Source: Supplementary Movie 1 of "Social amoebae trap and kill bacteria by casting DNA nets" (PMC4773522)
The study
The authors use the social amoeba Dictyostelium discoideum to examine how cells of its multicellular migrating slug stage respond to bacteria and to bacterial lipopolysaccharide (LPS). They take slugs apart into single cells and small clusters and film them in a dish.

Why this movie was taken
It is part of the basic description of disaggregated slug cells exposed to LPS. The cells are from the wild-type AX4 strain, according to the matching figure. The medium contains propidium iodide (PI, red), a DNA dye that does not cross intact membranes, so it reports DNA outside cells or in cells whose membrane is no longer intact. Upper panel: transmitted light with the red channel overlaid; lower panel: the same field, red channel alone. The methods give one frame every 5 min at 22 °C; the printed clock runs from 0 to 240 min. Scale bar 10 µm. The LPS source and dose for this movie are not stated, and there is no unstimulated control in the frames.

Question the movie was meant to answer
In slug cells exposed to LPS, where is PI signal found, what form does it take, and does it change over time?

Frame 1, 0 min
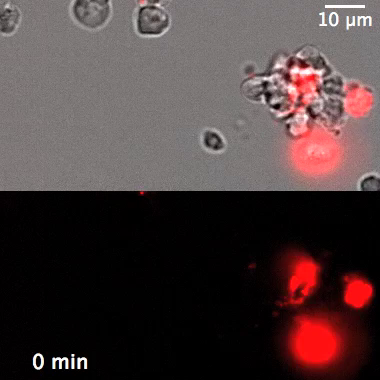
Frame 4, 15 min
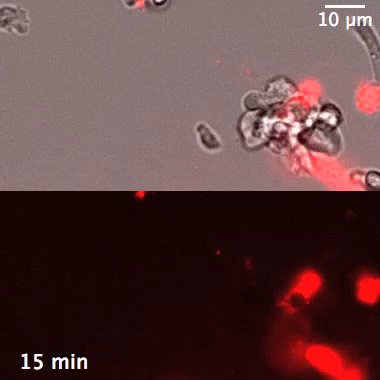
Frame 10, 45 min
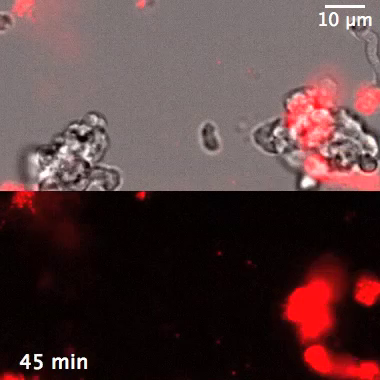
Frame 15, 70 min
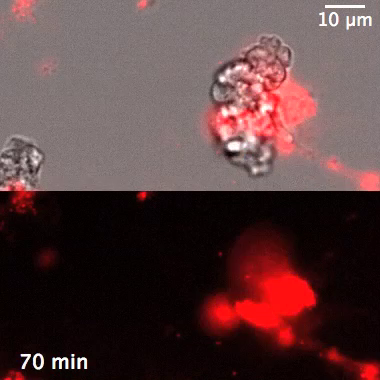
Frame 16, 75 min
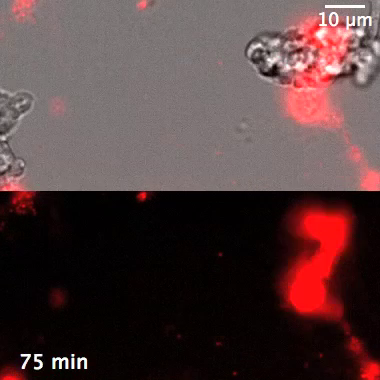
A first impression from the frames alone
A granular PI-positive patch appears where PI-dark amoebae had been. Seen: dark amoebae lie at this edge at 0-15 min; haze shows near it by 30 min, and a finely granular patch fixed to the dish by 40-45 min. Unlike the main core, this patch was not visible at 0 min, and its speckled texture differs from the smooth masses. Inference: it is a good candidate for release in place, by trap formation or lysis. Carriage from outside the field is equally possible because cell identity is lost between frames. The grains might be nucleoid-sized DNA bodies, but their origin is unknown.

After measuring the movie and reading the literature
A DNA patch appears, probably by landing
One grainy patch of dye-stained DNA that appears beside dark amoebae was preceded by a blurred glow and then stayed still for 80 minutes, so it more likely drifted in and landed than was released on the spot, although the film is too coarse to prove either.

Slug cells of Dictyostelium exposed to LPS shed DNA that propidium iodide stains red. The first reader noticed a grainy red patch in a corner where dark amoebae had been, and asked whether it was released there. The decisive tests, an uncropped field, z-stacks and faster sampling, are not available, so the cause remains open.

The patch is real. This one patch is absent at 0-20 min, visible by 35 min and covers at least 33 µm2. Its grain pattern repeats between sets of frames (correlation 0.91), it moves only with the drift of a static spot, and it stays from 35 to 115 min.

How it arrived leans against release on the spot. A blurred glow lies at the field's edge at 25 min and over the corner at 30 min; at 35 min grains are visible. A static spot stays sharp throughout, so the focal plane did not change. Supplementary Movie 2 has one comparable arrival, a blurred disc at 20 min and a compact body nearby at 25 min on bare substrate. That body is smooth, and a second disc there led to no landing in the next frame shown.

Several measurements pull the other way. The first glow is centred on the edge cell, whose outline contains red well above background at 25-30 min, so it cannot be said that this cell had none. Red triples between 30 and 35 min, and the normalised sharpness barely rises (0.17 to 0.20). Cell footprints had covered 66% of the site. No clean release in place was found anywhere to show what one would look like. I put landing at about 60% and release by the edge cell at about 25%.

Later, a cell touches the patch at 120 min. Its shape changes, and by 125 min most is gone, with a bright blob beside the cell. Patch signal halves while the static spot is steady, so bleaching does not explain it. Incoming cells carry red of their own, however, and this is one event. Pulling is a suggestion; uptake is untested.

The paper shows the patch, unmarked, in Fig. 1c at 70 min and does not discuss it. It already describes traps on tracks and floating and attached traps, so a landing clump would be ordinary. Limited searches and the papers opened gave no report of this landing or loss in Dictyostelium. The practical lesson is a caution: in this movie, a red patch beside a dark cell does not by itself identify the cell that made it.

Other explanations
1. The edge cell, or a cell touching it outside the field, released a trap that then spread onto the dish: about 25%. For: the frame 6 glow overlies the cell, the cell abuts the patch in frame 8, footprints cover 66% of the site, and red triples between frames 7 and 8. Against: in frame 7 the glow lies over substrate with no cell in focus beneath most of it, and at the cell's columns in frame 8 red is low (30-37) beside the patch (182-222).
2. A cell lysed in place or just beyond the edge: about 7%. For: granular debris is plausible. Against: no in-field cell is seen to turn red and vanish.
3. A cluster just outside the frame laid it down while crawling: about 6%. For: deposits on migration tracks are the paper's result. Against: no cluster outline enters the corner at 25-35 min. Untestable in the cropped movie.
4. Focus change, display scaling or compression: under 2%. Static spot and reproducible grains exclude it, though the background floats.

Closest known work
PMC4773522 (opened; the source and the nearest): S cells make PI-positive traps, some floating and some attached, and trap material is left on tracks. Same: loose and fixed extracellular DNA. Left as new: only the frame-by-frame arrival of one clump and its loss when cells arrive, neither with a proven mechanism.
PMC4937021 (opened at passages): same group's commentary; mainly mitochondrial DNA, S cells sloughed off. Nothing on movement or fate of deposits in those passages.
PMC7943724 (opened at Dictyostelium passages): review repeating the source result.
PMC7977263 (abstract opening only, not opened): macrophages clear neutrophil traps; different cells, and uptake is not shown here.
PMC6482146 (abstract opening only, not opened): PI staining of extracellular nucleic acid can be mistaken for dead cells (bacteria).

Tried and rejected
Conservation of red between glow and patch: not shown; it rises threefold, with clipping, saturation and threshold all possible causes. Automatic scan for new red bodies in Supplementary Movie 2: not usable, since many flags were slow intensity ramps or moving cluster parts. Supplementary Movie 3 frame 13 as a positive control for release in place: rejected, because a bright red body enters beside the dark cell in frame 12. So no positive control for release in place was found, and failing to see it here is weak evidence. Grains as nucleoids: rejected as untestable at this resolution. My earlier statement that the edge cell shows no PI signal of its own was too strong and is withdrawn.

